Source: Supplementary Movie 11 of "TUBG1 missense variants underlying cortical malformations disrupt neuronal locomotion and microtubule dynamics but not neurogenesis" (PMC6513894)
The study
The authors examine missense variants in the human γ-tubulin gene TUBG1 found in people with malformations of the cerebral cortex. Alongside work in mouse brain, they film microtubules in cultured cells, including skin-biopsy fibroblasts from two people carrying variants (Tyr92Cys or Thr331Pro) and from three unrelated controls.

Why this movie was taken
It is the example for the first control line (Control 1), without a TUBG1 variant, to be set beside the other control and subject-derived lines. The living human fibroblast was transfected with EB3-GFP, a protein that binds the growing plus ends of microtubules. One greyscale panel; bright signal is EB3-GFP. Spinning-disk confocal, 60x objective, 37 °C. Recording lasted 2 min; the interval is given as 500 ms in the movie legend but 200 ms in the methods, and the file has 601 frames. No clock or scale bar is visible in the frames supplied.

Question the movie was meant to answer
How do the growing ends of microtubules behave in a control fibroblast, where are they, and how do they move over time?

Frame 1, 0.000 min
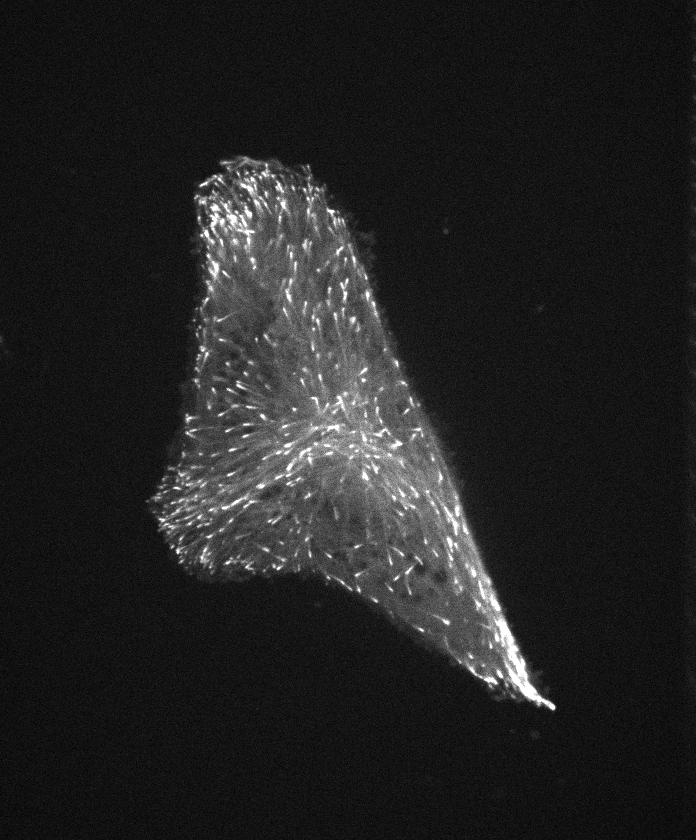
This interphase human fibroblast keeps its microtubules under constant renewal. In animal cells, γ-tubulin ring complexes template new microtubules, largely at the centrosome and also at the Golgi; α/β-tubulin then adds at the plus ends, which grow until they switch to shrinkage. EB3 recognises the nucleotide state of freshly added tubulin and falls off as that lattice matures, so each EB3-GFP comet marks an end that is growing; paused or shrinking ends largely go unseen. This cell carries no TUBG1 variant, so it supplies the baseline for asking whether altered γ-tubulin changes where plus ends grow, how fast and for how long.

The cell is already polarised, with two broad lobes and one narrow, tapering process, and hundreds of its microtubules are growing at once. Comets fan from a region near the cell centre, where the centrosome probably lies, although no centrosomal marker confirms it. They align along the lobes and crowd at their margins and in the tapering process, where many microtubules funnel together. An arc of aligned comets skirts a dimmer area that may lie under or over the nucleus; comets also grow within it. Round EB3-poor spots, probably vacuoles, endosomes or lipid droplets, dot this area and the far lobe's concave side. Faint filaments between comets suggest weak EB3-GFP binding along older lattice. Comet orientation implies mostly outward growth, but a single frame cannot establish direction or speed.

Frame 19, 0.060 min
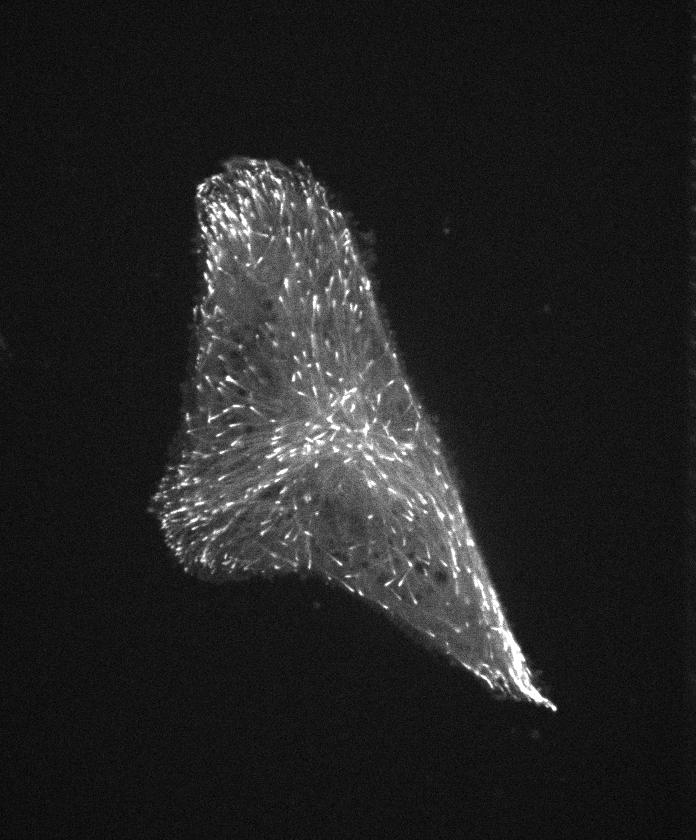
The plus ends advance outward while the cell keeps its shape, which supports the earlier inference from comet orientation. Traceable comets step away from the central region along the paths of their microtubules, toward the side margin and into the broad lobes. Each advances only a short distance over these few seconds, as expected for tubulin addition at individual ends. The cell outline and tapering process barely change, so this is polymer growth inside a nearly stationary cell.

Growth is not purely radial. Near the long straight margin, some comets follow oblique or curved paths, probably because their microtubules bend. Around the centre, short, bright comets at mixed angles look somewhat more prominent by the end. They could mark newly nucleated microtubules, rescued ones regrowing or ends crossing the focal plane; EB3-GFP alone cannot separate these. Comets stay dense at the lobe margins, consistent with incoming ends replacing those that stop growing, although individual turnover cannot be followed in that crowd.

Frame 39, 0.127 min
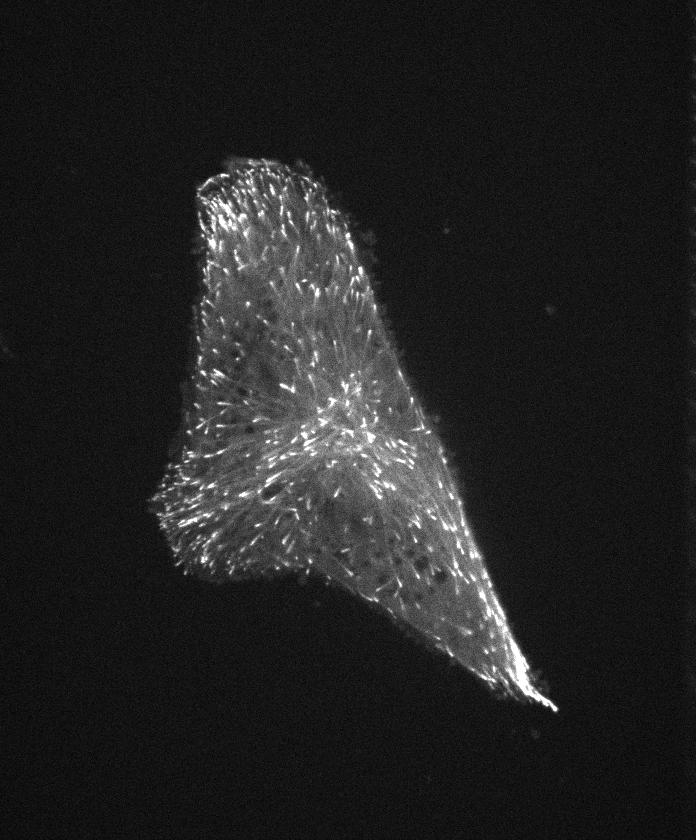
The array behaves like a steady state: individual plus ends turn over while the cell keeps the same overall layout of growth. The centre stays rich in comets as others spread into the lobes and along the arc beside the dimmer, possibly nuclear, area. This suggests that nucleation or rescue keeps supplying growing ends there, probably from the centrosome and perhaps the Golgi, though no single birth can be identified.

The oblique and curved comets between the centre and the long straight margin largely disperse, so the mixed-angle pattern noted earlier was at least partly transient. Those ends may have grown on, stopped growing and lost EB3, or left the focal plane. At a corner of the far lobe, comets trace a curved path just inside the edge, suggesting that some microtubules bend along the cortex instead of ending there. The tapering process remains crowded and the cell outline nearly fixed, so local turnover is not accompanied by visible cell reshaping.

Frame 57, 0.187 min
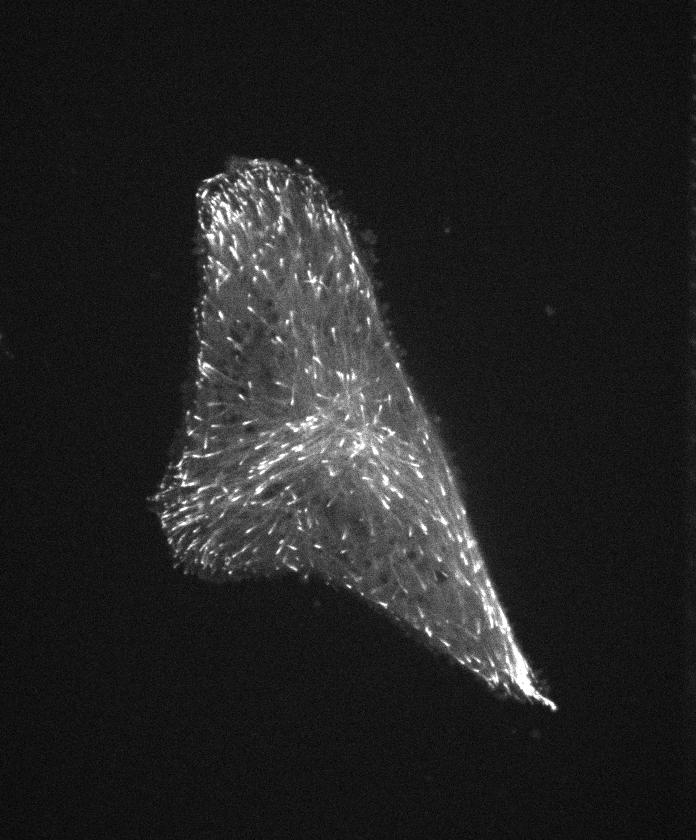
The microtubule array stays in its steady state, and its radial organisation becomes easier to read. As the short, mixed-angle comets on the far-lobe side of the centre thin out, faint filaments can be seen converging there, while bright comets remain concentrated just beside this point. That strengthens the case for a centrosomal organising site, although nearby Golgi nucleation could contribute. From here, plus ends keep advancing in two streams flanking the dimmer area, one into the broad side lobe and the other toward the tapering process.

Partway along the far lobe, several comets form a small star-like cluster that persists over the later part of the interval. Most likely, microtubules growing at different angles cross there; a local, non-centrosomal nucleation site is possible, but no outward burst from it can be followed. Curved comets still hug the far lobe's corner, so the cortical bending noted earlier is sustained, while the cell outline remains essentially unchanged.

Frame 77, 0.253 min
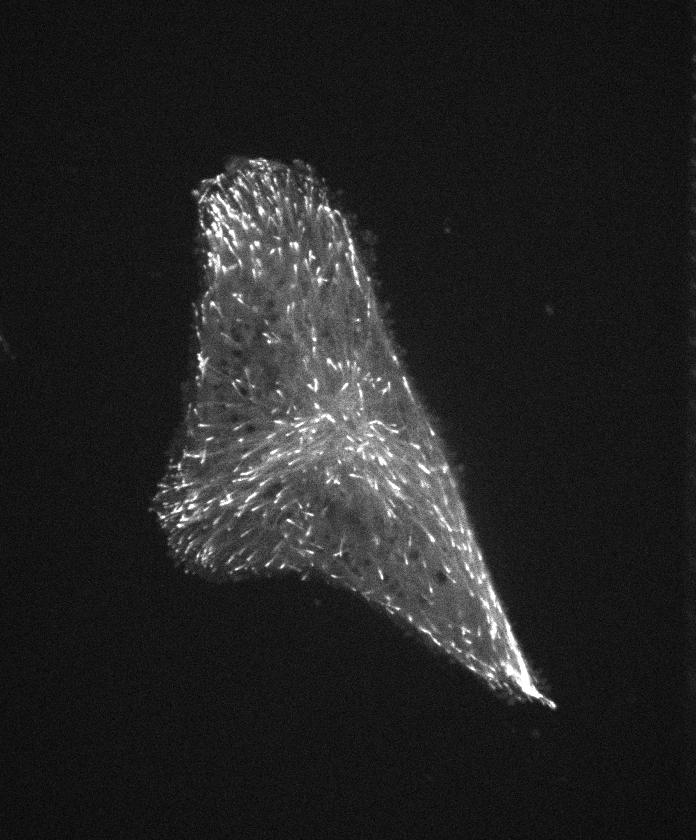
A group of plus ends grows out from the cell centre toward the far lobe, which is the clearest sign so far of radial growth from an organising site. A short row of comets on that side advances together and widens into an arc, while more comets appear at its flank, pointing toward the long straight margin. Inside the arc, the hazy centre has fewer bright comets, as expected if ends that began growing at similar times are leaving a shared origin, probably the centrosome. Staggered nucleation or rescue could produce the same pattern, and the births themselves are not resolved. The comets thinning earlier on this side were therefore a lull in supply, not a lasting loss.

The star-like cluster in the far lobe loosens without sending out a burst, favouring crossing microtubules over local nucleation. At the lobe's corner, straighter, edge-directed comets largely replace the curved ones, so bending along the cortex there looks intermittent. The cell outline holds.

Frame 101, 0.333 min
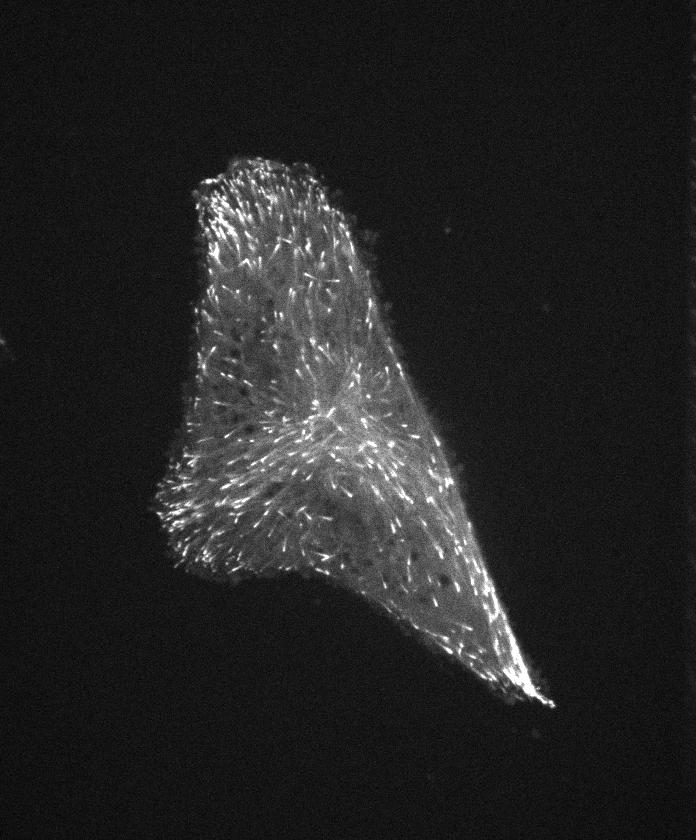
The front of plus ends that left the cell centre breaks up as its members grow on separately, as expected when microtubules share an origin but differ in speed, path and lifetime. The arc facing the far lobe loosens into scattered comets farther out, while others spread toward both side margins. Replacement is slow: the centre holds only about nine comets, against about fifteen at the start, with a few bright ones left at the convergence and on its dimmer-area side. Nucleation or rescue has therefore probably not yet caught up with the departures. A faint oblique track also becomes visible through the centre, with comets along its outer part; it is probably one or a few microtubules brought into view by weak lattice binding or a focus change.

Some growth cuts across the main array. In the far lobe a comet travels nearly crosswise, and mixed-angle comets persist between the broad side lobe and the dimmer area. These could be bent centrosomal microtubules or ones nucleated elsewhere. Margins and tapering process remain densely supplied, and the outline holds.

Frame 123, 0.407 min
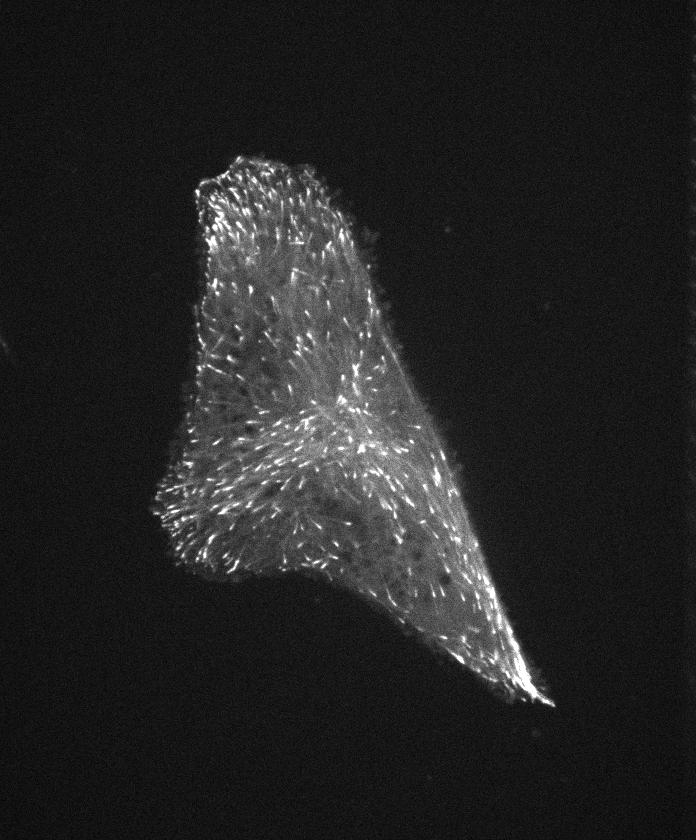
Growing ends leave the cell centre unevenly: supply falls on one flank while rising on another. The comets launched earlier toward the far lobe move on and leave a sparser zone behind them, whereas bright comets gather in a short column on the centre's long-straight-margin side, building up over the second half of the interval. Clustered nucleation or rescue near the centrosome or Golgi could produce this, as could ends overlapping along shared paths. The oblique track through the centre loses contrast, so it was a transient view of those microtubules.

One compact bright focus, on the side of the centre facing the tapering process and dimmer area, stays in place while comets move past it. A stationary EB3 spot inside the radial array is probably the centrosome itself, with EB3 on ends or proteins held there, though no marker confirms it.

Between the broad side lobe and the dimmer area, the mixed-angle comets resolve into a small fan, with faint tracks converging at its base and comets spreading toward the concave margin and the dimmer area. This could be local, non-centrosomal nucleation, but microtubules splaying as they pass around or over a nucleus would look similar. At the far lobe's corner, comets line the edge again, supporting intermittent cortical bending.

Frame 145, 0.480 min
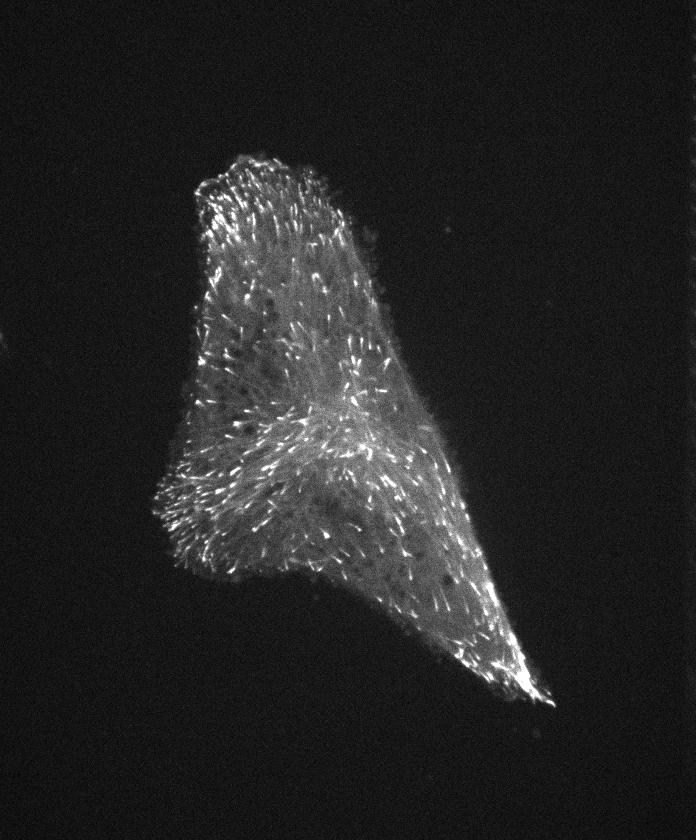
The comets that had gathered in a column beside the centre grow apart into a fan, with some heading up the far lobe and others turning obliquely or almost sideways toward the long straight margin. Their diverging paths support growth from a shared source over simple overlap along one track, though the fan's base lies slightly off the point where the faint filaments converge. It could therefore be centrosomal or arise from nearby Golgi, and the nucleation or rescue events remain unseen. As these ends leave, the centre becomes hazier with fewer bright comets, another lull like the one before the earlier outward front.

The smaller fan near the dimmer area disperses: its converging tracks fade and its comets scatter, mostly toward the concave margin, without an obvious new set at its base. That argues against a steadily active nucleation site, but not against a brief one. The stream into the broad side lobe stays dense, and the cell outline holds.

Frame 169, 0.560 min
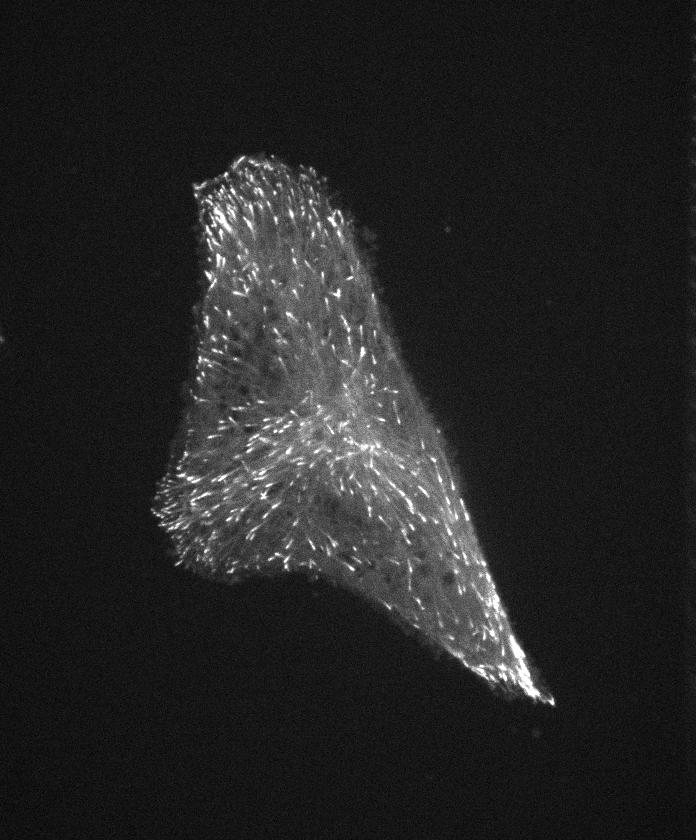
Growing ends now leave the cell centre mainly on the side facing the tapering process, so the lull there was brief and the balance of supply has shifted again. Midway through, a short row of nearly parallel comets appears between the centre and the dimmer area. It then spreads and blends into an orderly stream along that area's edge, while behind it the fixed bright focus, probably the centrosome, persists with comets around it. This fits a centrosomal source with staggered nucleation or rescue, though the births are still unresolved and Golgi nucleation could contribute.

Meanwhile the earlier fan toward the far lobe thins as its ends grow up the lobe. A few sideways or backward-pointing comets linger near the long straight margin, probably on bent microtubules. On the far lobe's opposite side, mixed-angle comets gather near the edge and some align along it, suggesting that cortical guidance is not confined to the corner. The cell outline holds.

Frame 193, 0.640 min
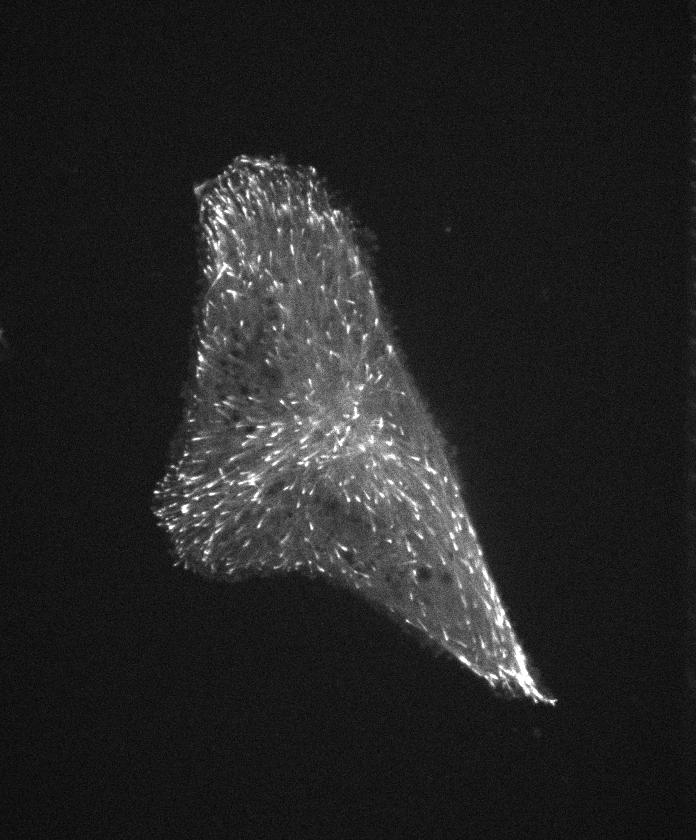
Growing ends gather again at the cell centre, so the balance of supply swings back after favouring the tapering-process side. Comets on that side move out along the dimmer area's edge, but the fixed bright focus among them stays put, as expected of a centrosome and not of travelling ends. Short, bright comets build up in the second half of the interval between this focus and the hazy point where the faint filaments converge. They point at mixed angles, some toward the far lobe and the long straight margin. Renewed nucleation or rescue near the centrosome would explain this; so would microtubules crossing in focus.

Where the far lobe narrows, mixed-angle comets on its concave side give way to a bright, oblique line along the edge that persists to the end. This strengthens the case for cortical guidance there, probably with several ends following closely aligned microtubules. Near the tip of the broad side lobe, one compact bright spot stays almost in place, more likely overlapping or stalled ends than a single growing plus end. The outline holds.

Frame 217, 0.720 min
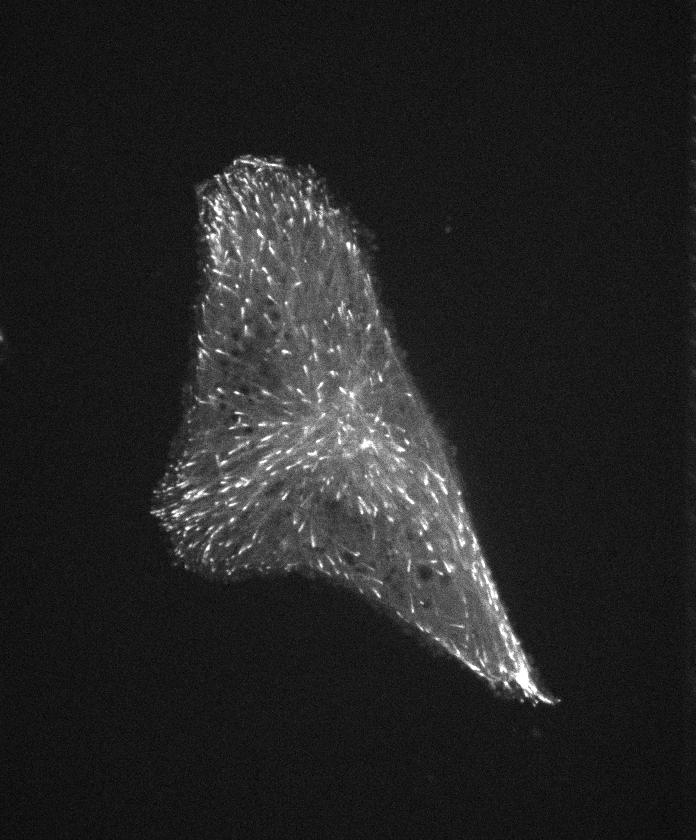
The mixed-angle ends at the cell centre grow apart, and the pattern becomes more clearly radial, with comets spreading into the broad side lobe, the base of the far lobe and around the dimmer area. As they leave, the fixed bright focus on the side facing the tapering process stands out and brightens to its strongest so far. Individual comets move on while it stays, so it is probably the centrosome, brightened by several ends starting or crossing on it; a Golgi site cannot be excluded.

A small set of nearly parallel comets advances to the edge of the dimmer area, and a few ends run across that area, so if it is the nucleus, some microtubules pass over or under it.

The bright oblique line on the far lobe's concave side breaks up, while comets align along the lobe's end, so cortical guidance is local and short-lived. The compact spot near the broad lobe's tip also disappears, arguing against a lasting structure. The outline holds.

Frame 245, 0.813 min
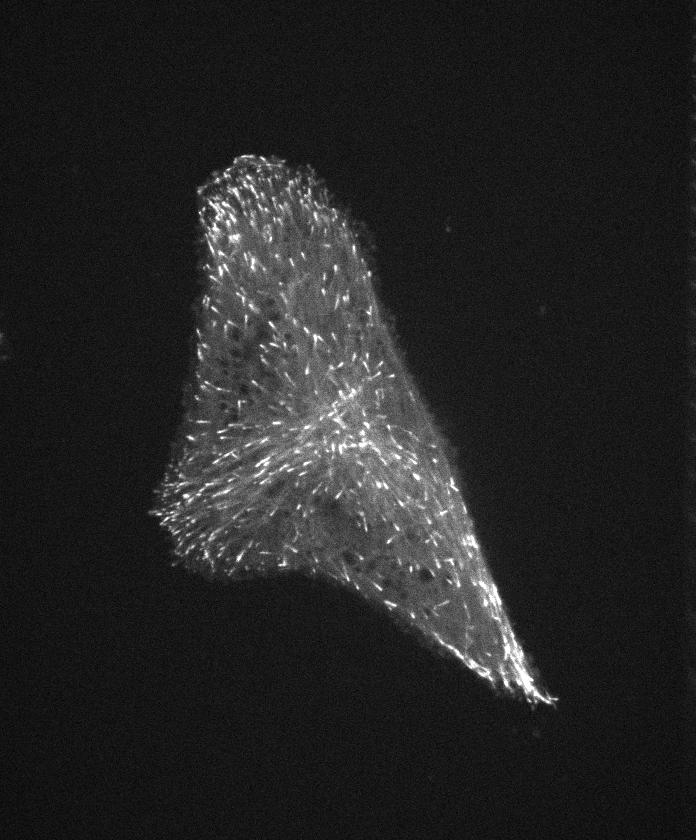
The cell centre launches another group of growing ends, this time toward the base of the far lobe and the long straight margin. The number of comets there about doubles over the interval. Bright ones build up around the convergence of the faint filaments midway through, then draw out into an oblique row with several comets spreading beyond its outer end. The row recalls the earlier transient oblique track, so ends may be growing along a shared, partly bundled path, though a focus change could help reveal it. Renewed nucleation or rescue near the centrosome probably feeds it.

A short row of comets, nearly crosswise to the cell, forms beside the fixed bright focus. The comets in this row are separate growing ends, but the focus at its end keeps its place, which again fits a centrosome beside which new ends start.

The parallel comets at the dimmer area's edge separate as some advance over it. The line along the far lobe's end breaks into shorter comets, again showing brief cortical alignment, while the outline holds.

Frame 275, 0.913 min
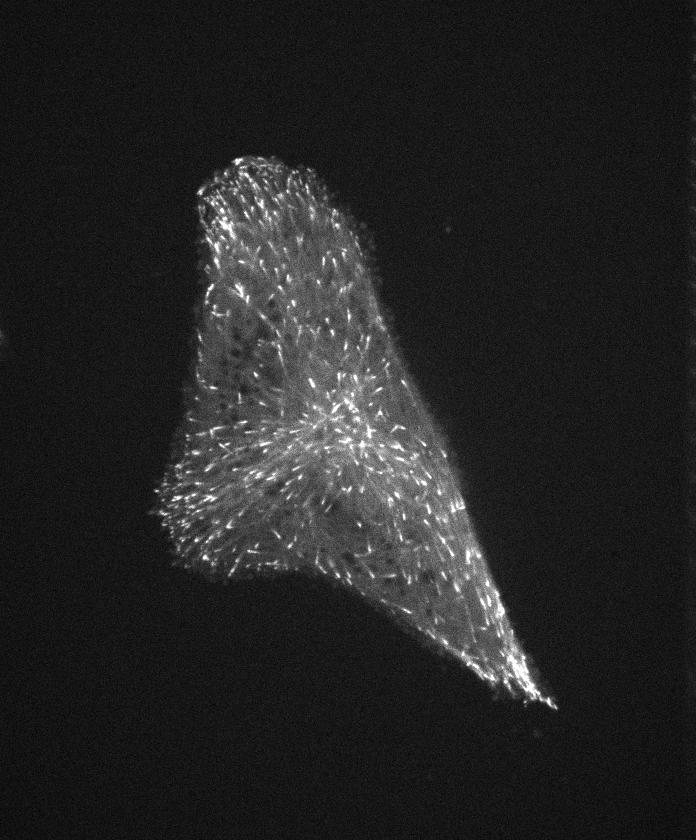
The cell centre now sends growing ends out in nearly all directions, so the array looks more star-like than in the earlier one-sided launches. The oblique row through the centre persists for most of the interval, then breaks into short comets at mixed angles. Successive ends therefore probably used a shared path for a few seconds before spreading. Bright comets remain around the convergence point as others leave, consistent with continued nucleation or rescue near the centrosome, though births remain unresolved.

The short crosswise row beside the centre splits into roughly parallel comets that advance to the dimmer area's edge, while the bright focus they flanked stays behind. Travelling ends and a fixed, probably centrosomal, spot are thus separable here.

On the far lobe's concave side, near the margin, comets gather and trace a hooked path, with a faint curved filament leading inward from it. Microtubules there probably buckle or turn as they meet the cortex or an internal obstacle. The outline holds and the tapering process stays crowded, though its bundle of comets is dimmer than at the start, so turnover continues without reshaping the cell.

